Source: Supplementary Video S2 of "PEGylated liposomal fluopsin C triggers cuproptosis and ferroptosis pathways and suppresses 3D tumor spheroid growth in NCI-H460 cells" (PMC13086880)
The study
Fluopsin C is a natural copper complex tested as an anticancer agent. The authors load it into PEGylated liposomes (PEG-FlpC) and examine its effects on human non-small-cell lung carcinoma cells (NCI-H460), grown as flat monolayers or 3D spheroids.

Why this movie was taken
It follows live monolayer cells during exposure to PEG-FlpC at its IC50 (1.0 µM, defined by a 24 h metabolic activity assay). A companion movie shows the control. The file caption does not say which of the two this is; it is taken to be the treated one from file order and frame content. Single panel, transmitted light, greyscale, 20x, no fluorescent marker. Cells are in a 48-well plate on an EVOS FL Auto system. The paper states one image every 3 min for 24 h; the printed clock runs from 00:02:50 to 24:57:41 over 481 intervals. No scale bar is visible.

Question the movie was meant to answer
How do the shape, attachment and division of the cells change, if at all, over about a day of exposure, and when?

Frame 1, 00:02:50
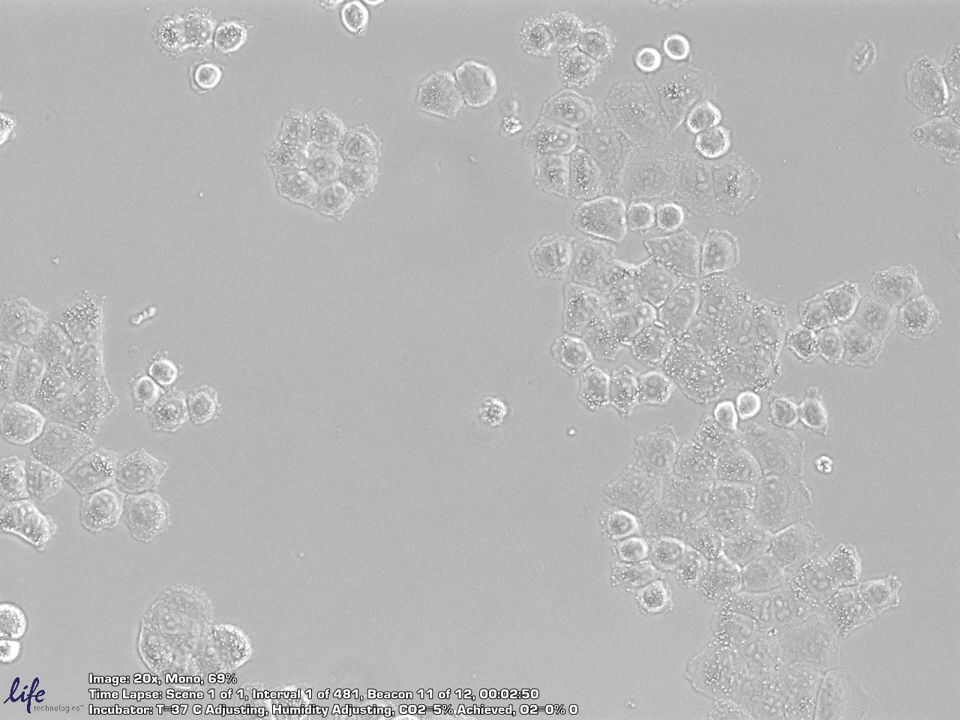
NCI-H460 lung carcinoma cells grow as an adherent monolayer, holding the substrate through integrin adhesions and their neighbours through cell-cell contacts, while actin-driven lamellipodia spread the free margins. To divide, a cell normally loosens its adhesions, rounds up under cortical tension, splits and respreads. The experiment asks whether that cycle of attachment and division survives Fluopsin C, a copper complex delivered in PEGylated liposomes. The liposomes are probably too small to resolve here, so uptake must be inferred from the response. In other systems, excess intracellular copper causes oxidative and protein-folding stress, but an unlabelled movie cannot show which pathway acts.

Three minutes in, the population looks largely healthy. Most cells sit in cohesive islands, with thin, flat bodies, visible nuclei and nucleoli, and ruffled outer edges that indicate firm adhesion. Several bright, rounded cells lie in pairs, which probably are daughters that have just divided and not yet respread, although a single frame cannot exclude loosely attached or dying cells. Refractile granules, perhaps lipid droplets or endocytic vesicles, dot many cells already, so they are a baseline feature rather than evidence of drug action. A few small, lumpy bodies are probably dead cells or fragments predating any effect. Open substrate leaves room for spreading and proliferation.

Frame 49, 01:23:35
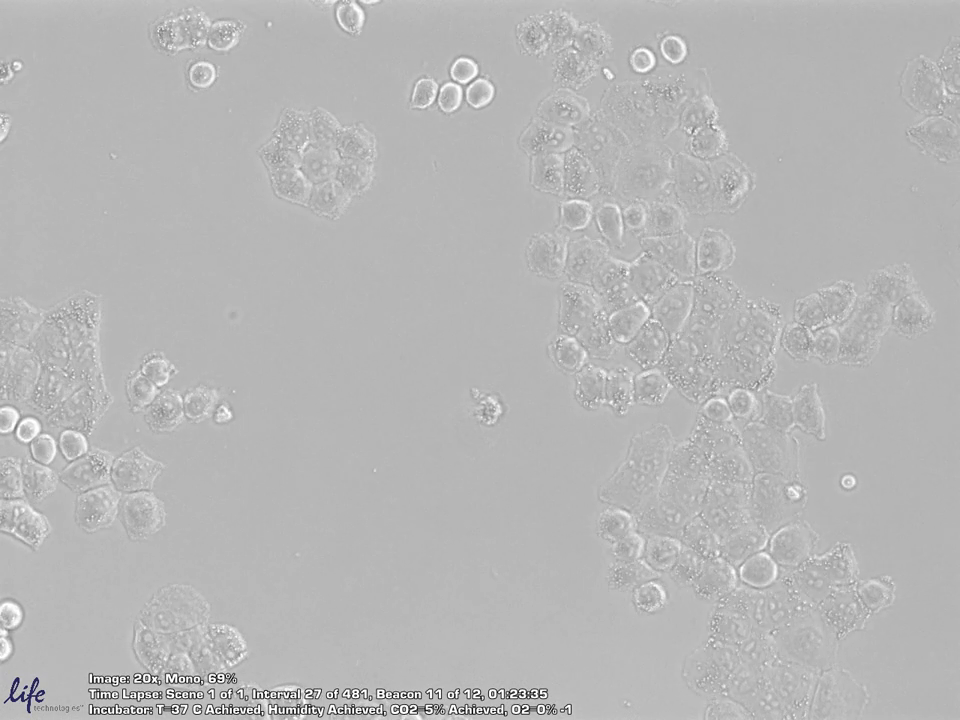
The cells are still completing mitosis and starting to reattach, so the division cycle works through the first 80 minutes. At least five cells round up, cleave and leave paired daughters. Two adjacent cells on open substrate between the ring-shaped island and the main sheet become four between about 43 and 59 minutes, and two more in the left-hand island do so by 71 minutes. One cell inside the main island rounds by 31 minutes and has split by 43, so its spindle and contractile ring evidently still function. These cells may have been committed to mitosis before much drug entered, so a later block remains possible.

Daughters also respread: a bright pair on the main island's upper margin flattens back among its neighbours, supporting the earlier reading of such pairs. Another pair just above it stays round, so its state is unresolved. Fresh rounding within the islands suggests further mitotic entry. Most islands remain flat and cohesive, with no widespread detachment or blebbing.

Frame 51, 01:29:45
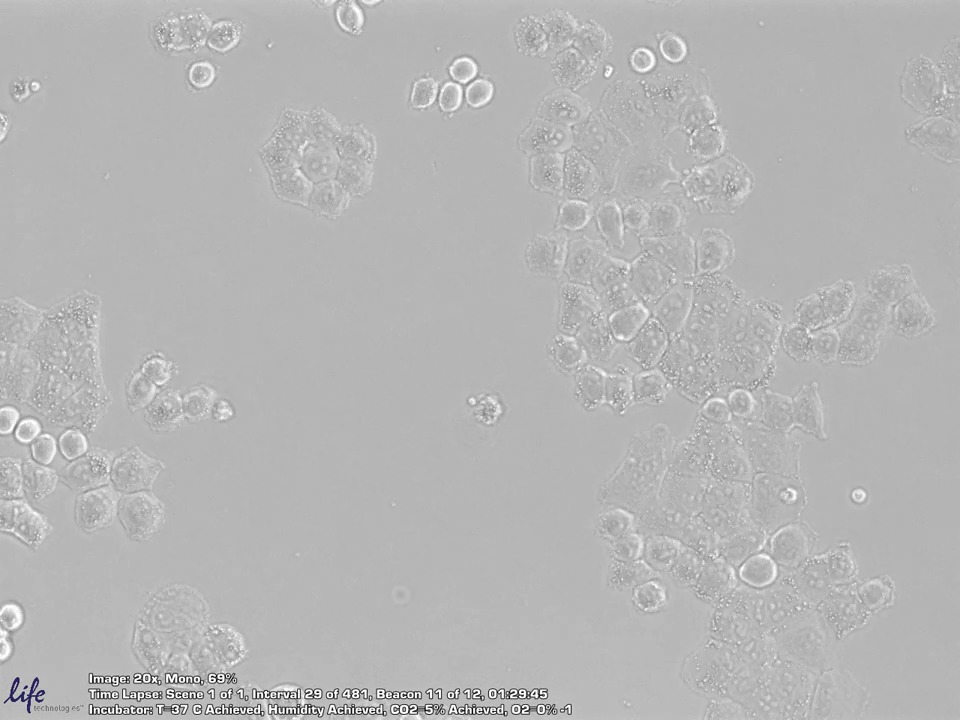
One cell near the upper island's outer margin abruptly loses its hold on its inner neighbour and contracts. It was flat at the start of the interval, but six minutes later its body is narrower and its granules are crowded together. Its inner edge is knobbly, and bright strands bridge the gap, probably retraction fibres or remnants of the junction. Actomyosin tension has probably overcome the local cell-cell and substrate adhesions, causing a recoil faster than gradual respreading. This could be early mitotic rounding, ordinary tension in the sheet or the first sign of stress. One cell cannot tell these apart; whether it divides, respreads or blebs will.

Elsewhere there is little change. A bright cell inside the main island becomes less elongated, consistent with continued mitotic rounding, while another in the lower island stays round without cleaving. Neighbouring islands remain flat and joined, so adhesion is not failing across the population.

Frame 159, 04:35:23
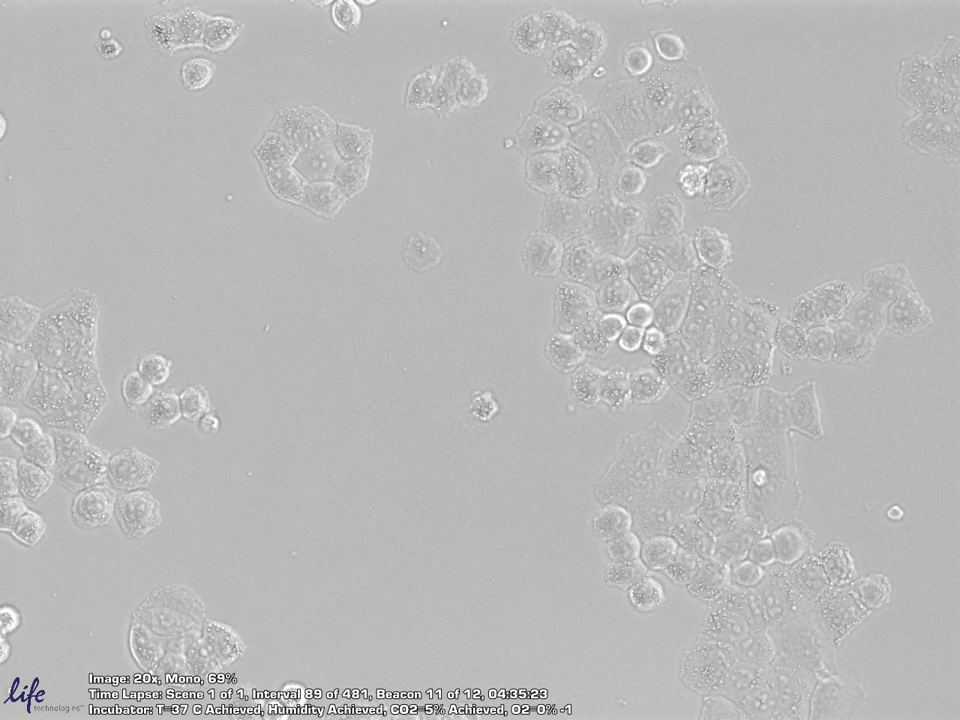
The cells still complete mitosis well into the fourth hour, while one neighbour has probably begun to die. The contracting cell beside the upper island does not divide or respread: it is covered in blebs by about 1:50 and a bright, lobed cluster by 2:31. That favours the stress reading, probably apoptosis, but a single death need not be caused by the drug.

At least four cells divide. The round cell in the lower island cleaves by about 1:50 and one in the main island by 2:14. The flat cell the dying one pulled away from rounds by 2:31 and has split by about 2:45. The main island's second round cell waits over an hour, then furrows at about 3:33 and has cleaved by 3:40, so late entrants still assemble a working contractile ring.

Reattachment is uneven. The quartet beside the upper island flattens into a cohesive cluster, while the main island's first daughters remain round two hours after cleavage, perhaps because of crowding or slow adhesion. A faint disc drifts onto bare substrate by about 2:21 and settles, but it never spreads, so it is probably a cell remnant. An outer-margin cell has also contracted since about 3:40; its fate is open.

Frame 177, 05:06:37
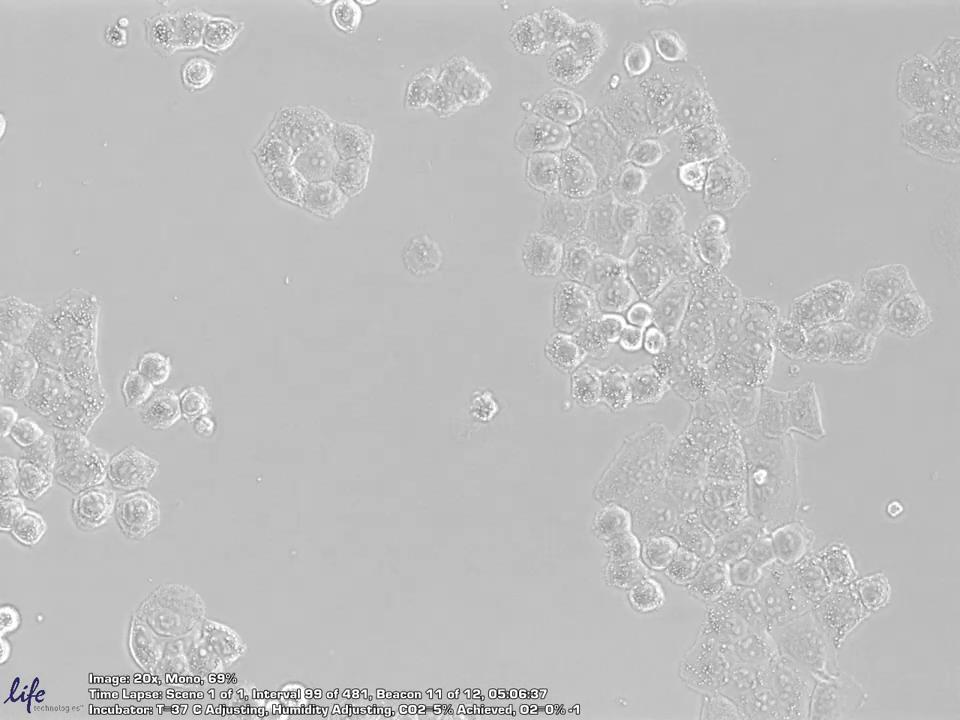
The outer-margin cell that had been contracting now becomes unstable at its surface. It keeps its footing beside the main island, but between about 4:54 and 4:57 it sends a narrow projection toward the blebbing cell, and by 5:06 a bright, round body sits at that end instead. Such speed suits pressure-driven blebbing, in which a contracting actomyosin cortex forces cytoplasm through a weak spot, better than steady lamellipodial spreading. Early apoptosis is therefore plausible, though an asymmetric division or an adhering fragment is not excluded.

The earlier blebbing cell loses most of its separate lobes from about 4:51 and becomes a smaller, smoother bright body, still against its flat neighbour. This continued shrinkage strengthens the case for death.

A quieter change begins elsewhere. Two cells in the left-hand group, flat polygons at the start, gather their bodies around the nucleus by 5:06 and leave a thin skirt on the substrate, an early loss of spreading without detachment. A round daughter in the lower island flattens into contact with its neighbours, whereas the main island's four daughters stay rounded, the first pair now for more than two and a half hours.

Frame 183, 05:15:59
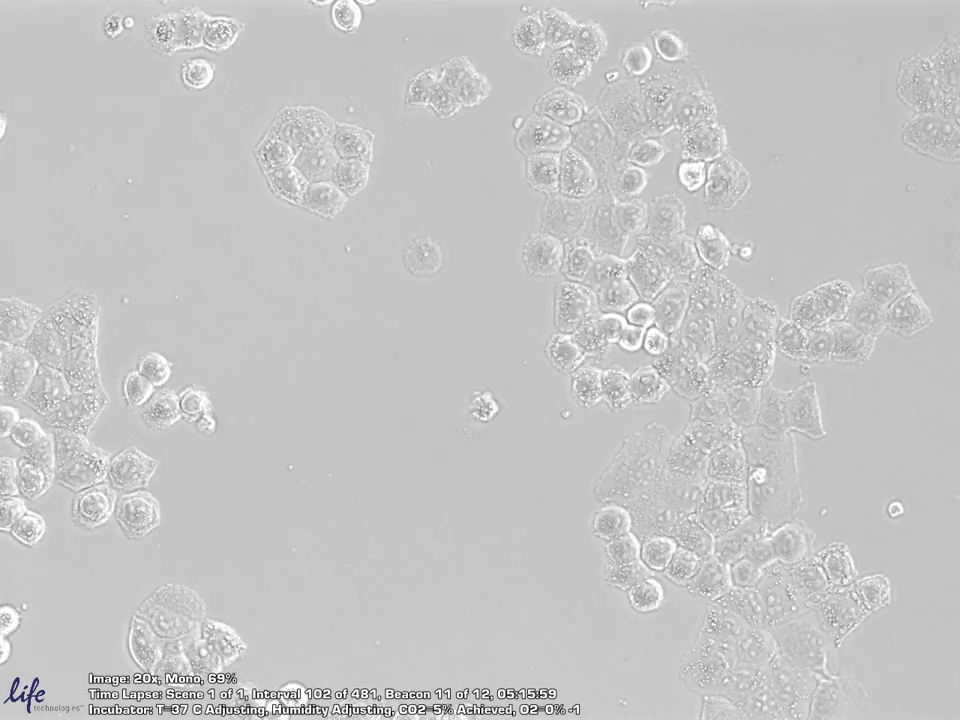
The outer-margin cell is now blebbing dynamically, pushing out and withdrawing parts of its surface within minutes. The round body at its inner end sinks into a lumpy cap by 5:09 and is a small bright peak by 5:15. This withdrawal favours a bleb, in which new cortical actin and myosin pull the detached membrane back, and argues against the asymmetric division or adhering fragment left open earlier.

Its instability then moves to the free side: by 5:12 a beaded projection points over bare substrate, and by 5:15 small round bodies sit just off that edge. They may be blebs on a thin tether or shed fragments, although passing debris is not excluded. In other cells, caspase-activated ROCK1 drives such contractility during apoptosis; that is a guess here, as is any link to copper stress.

The first blebbing cell stays compact and attached, which fits continued dying. The four daughters remain round. The two left-hand cells keep gathering into domes ringed by thin skirts, and a few cells in the lower island start to do the same, while most of the sheet area is still flat and joined.

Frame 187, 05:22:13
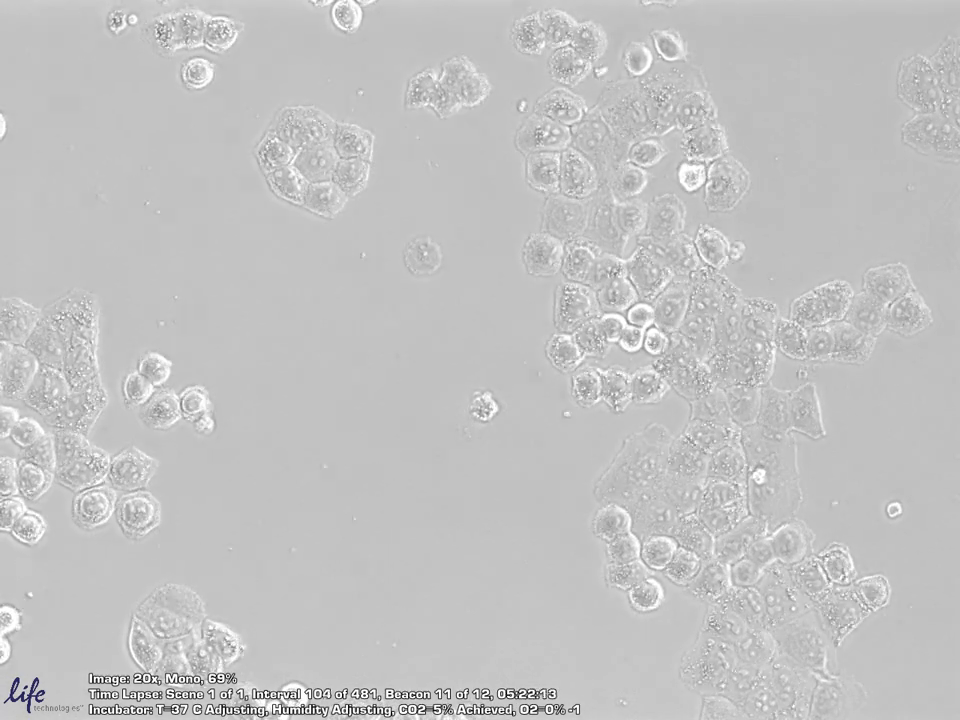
The outer-margin cell is still remodelling its surface, and most of the change is now withdrawal. The bright peak at its inner end has sunk by 5:22, leaving a more even, angular outline. On the free side, the small bodies that stood off over bare substrate lie closer by 5:19 and form a lumpy cluster against the cell edge by 5:22. That return favours blebs still joined to the cell, perhaps by a thin tether, over shed fragments or passing debris, though a loose fragment that drifted back and stuck cannot be ruled out.

Withdrawal within minutes implies that the cell can still rebuild cortical actin and contract it with myosin, so it probably retains ATP and has not yet lysed. Blebbing of this kind can precede apoptotic death but can also be reversible, so its fate remains open.

The first blebbing cell stays compact and the four daughters remain round. The surrounding sheets keep their contacts, and the doming of the left-hand and lower-island cells advances too slowly to show a clear step in six minutes, so the loss of spreading is gradual where the blebbing is fast.

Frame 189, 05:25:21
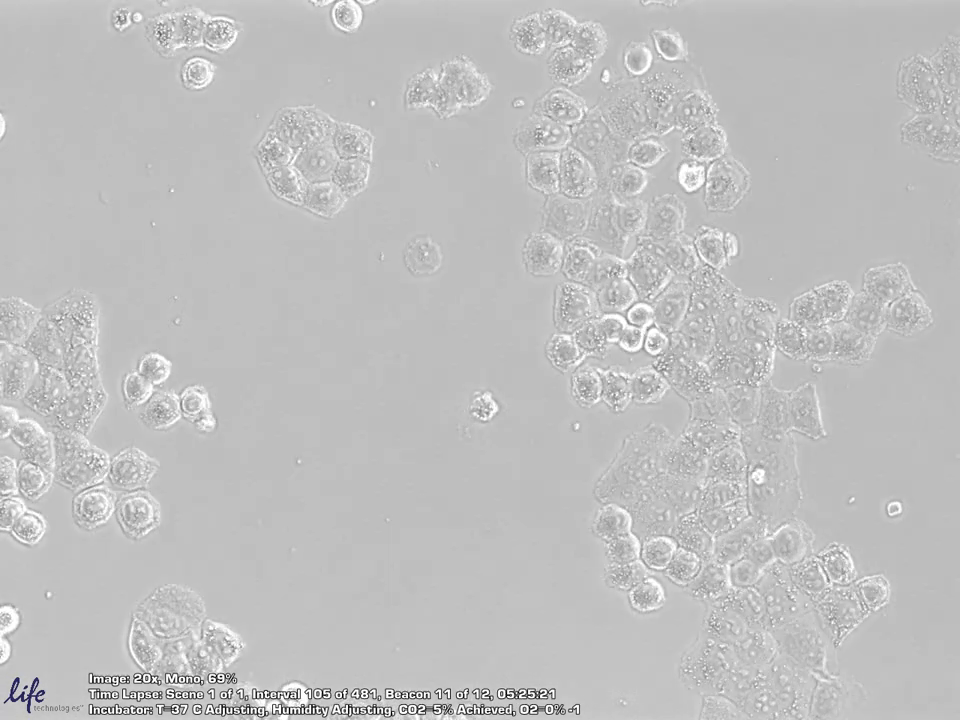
The outer-margin cell keeps remodelling its free side. In three minutes the lumpy cluster there is replaced by a narrow, ridged cap pressed lengthwise against the cell edge, while the cell body stays angular and anchored to the main island. Blebs being pulled back, with their membrane folding or merging as cortical actin and myosin reassemble beneath it, would explain this, although one broad new bleb could look similar. The closer fit again favours material still joined to the cell, but an adhering fragment that has turned or flattened is not excluded. Such rapid shape change suggests the cell still has a working cortex, so its fate remains open.

In the lower island, a bright round cell at the margin dims and shows more granules, perhaps because it is starting to flatten; one interval cannot confirm respreading. The first blebbing cell stays compact, the four daughters stay round and sheets remain joined. Blebbing is still confined to scattered cells, but the first domed cells in the left-hand group now have sharply ringed bodies above thin skirts.

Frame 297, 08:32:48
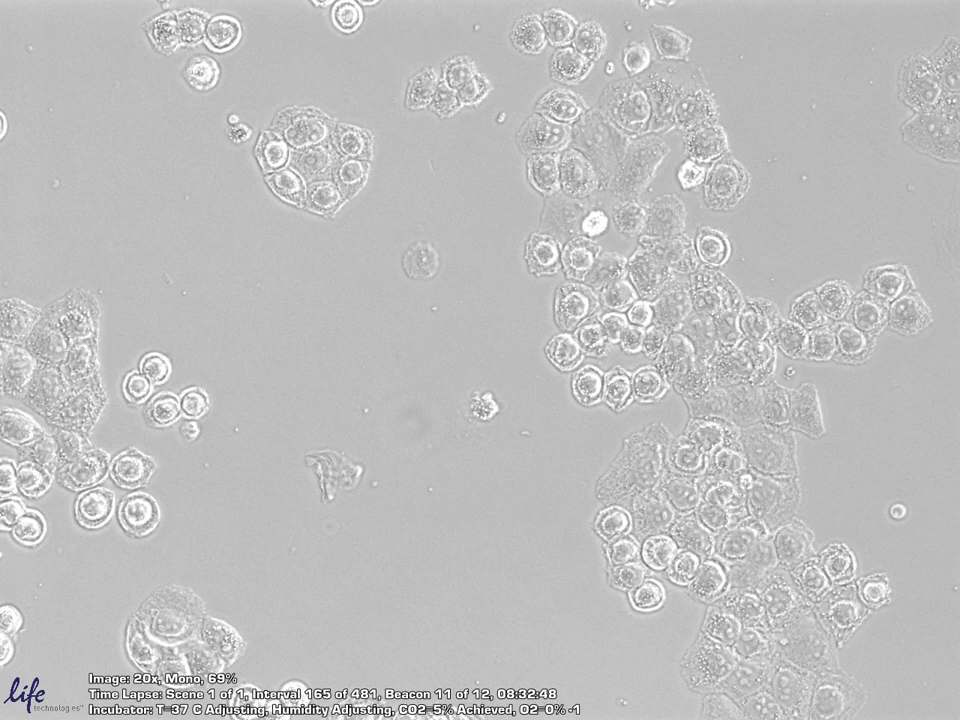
The response now spreads through much of the population: the doming first seen in the left-hand group reaches the main sheet, lower island and side cluster from about 5:40 and the ring-shaped island from about 6:20. Cells gather into thick, sharply outlined bodies around the nucleus, leaving thin, granular skirts. Fine texture across the cell regions roughly doubles between 4:00 and 8:30 but barely changes in the companion well. Actomyosin contraction with partial loss of spreading could do this, as could perinuclear organelle swelling; both are guesses. Contacts and footprints mostly persist.

I see no new cleavage. Instead, two pairs of sister cells lose the visible boundary between them, one in the left-hand group at about 7:04 to 7:18, one in the upper island at about 8:07 to 8:21. A reopened intercellular bridge would leave binucleate cells; tight overlap could look similar.

The outer-margin cell becomes a smooth, attached dome by about 7:00, so its blebbing did not lead directly to death. Nearby, a flat cell collapses into a bright, lobed body by about 8:01, probably dying. A crumpled sheet, perhaps a cell remnant, leaves the left-hand group's edge at about 6:20 and drifts over bare substrate.

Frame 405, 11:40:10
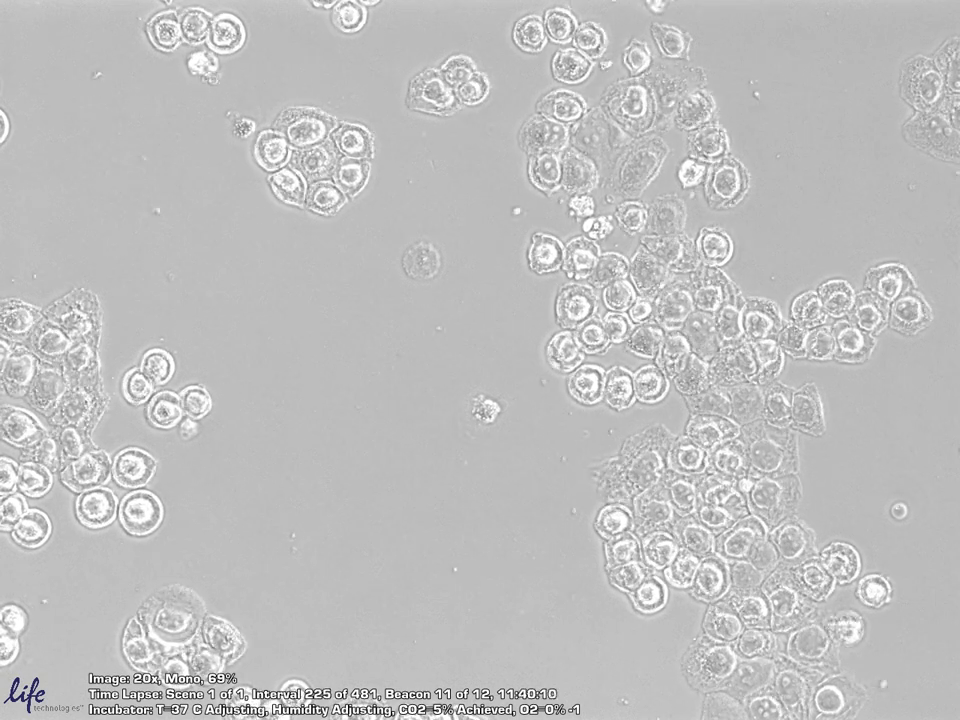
The population keeps losing its spread form, and a minority of cells now go on to die. In the ring-shaped island, the thin skirts draw in around the domes and the outer border becomes scalloped, and more of the left-hand sheet domes up. Weakening peripheral adhesions under sustained actomyosin tension would explain this. Neighbours mostly stay joined and in place, so contraction outpaces detachment.

At least three cells collapse. The round cell below the upper-left trio, already granular, is ragged with blebs by about 8:48. A flat cell beside the one that compacted by 8:32 becomes a second bright, lobed body by 9:04, leaving bare substrate. A tapered cell at the lower right margin balls up between about 9:44 and 9:58, then keeps blebbing, alternating between a bright, compact mass and a granular one, which suggests prolonged apoptotic blebbing.

The drifting sheet crosses the bare substrate and by about 10:30 catches on the outer edge of the large flat cell in the lower island, where it stays as a crumpled strand. Remnants like this stick passively, so spikes on that edge need not belong to the living cell.

Most domed cells do not follow the dying ones. I see no clear cleavage, consistent with suppressed division.

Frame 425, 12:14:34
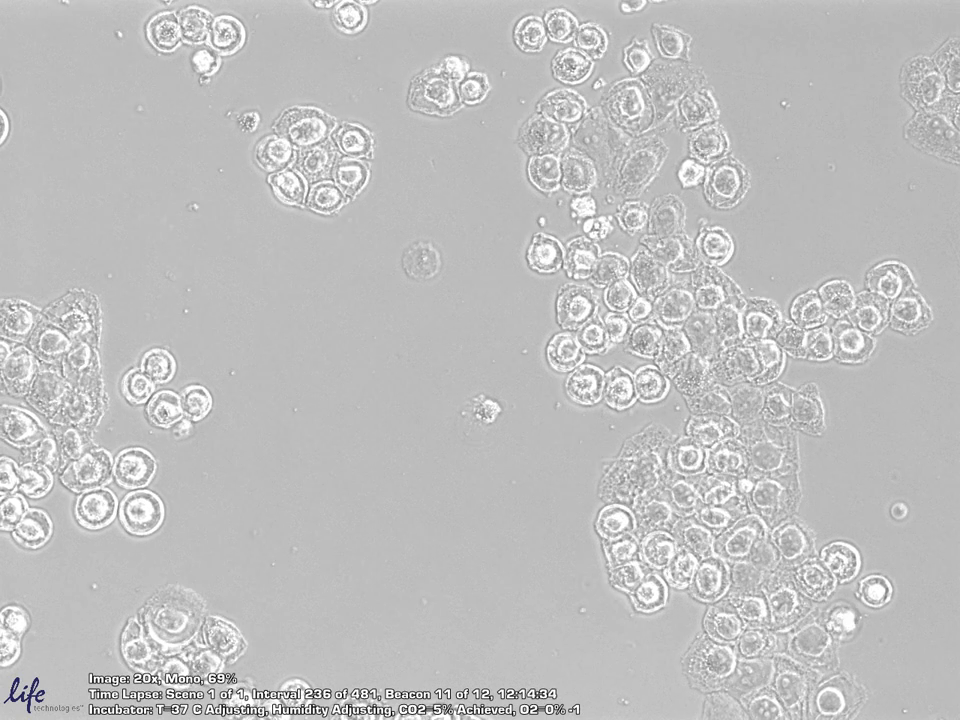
Death continues cell by cell while the rest of the population holds its contracted form. In the small cluster between the ring-shaped island and the main sheet, one domed cell starts to lobe at about 11:55 to 11:58 and is a bright, irregular body by 12:14, still touching its partners. Blebbing followed by shrinkage would fit apoptosis, and it shows that some domed cells do progress to death, though most do not.

The granular cell at the lower right margin shrinks from about 11:55 into a compact, bright mass with a pale, rounded bulge beside it, so it is still contracting or condensing. The pale bulge could be a late, fluid-filled bleb, but membrane integrity cannot be tested without a dye. The lobed cell below the upper-left trio also compacts.

Neighbouring sheets stay joined and in place, and I see no cleavage, so division still appears suppressed.

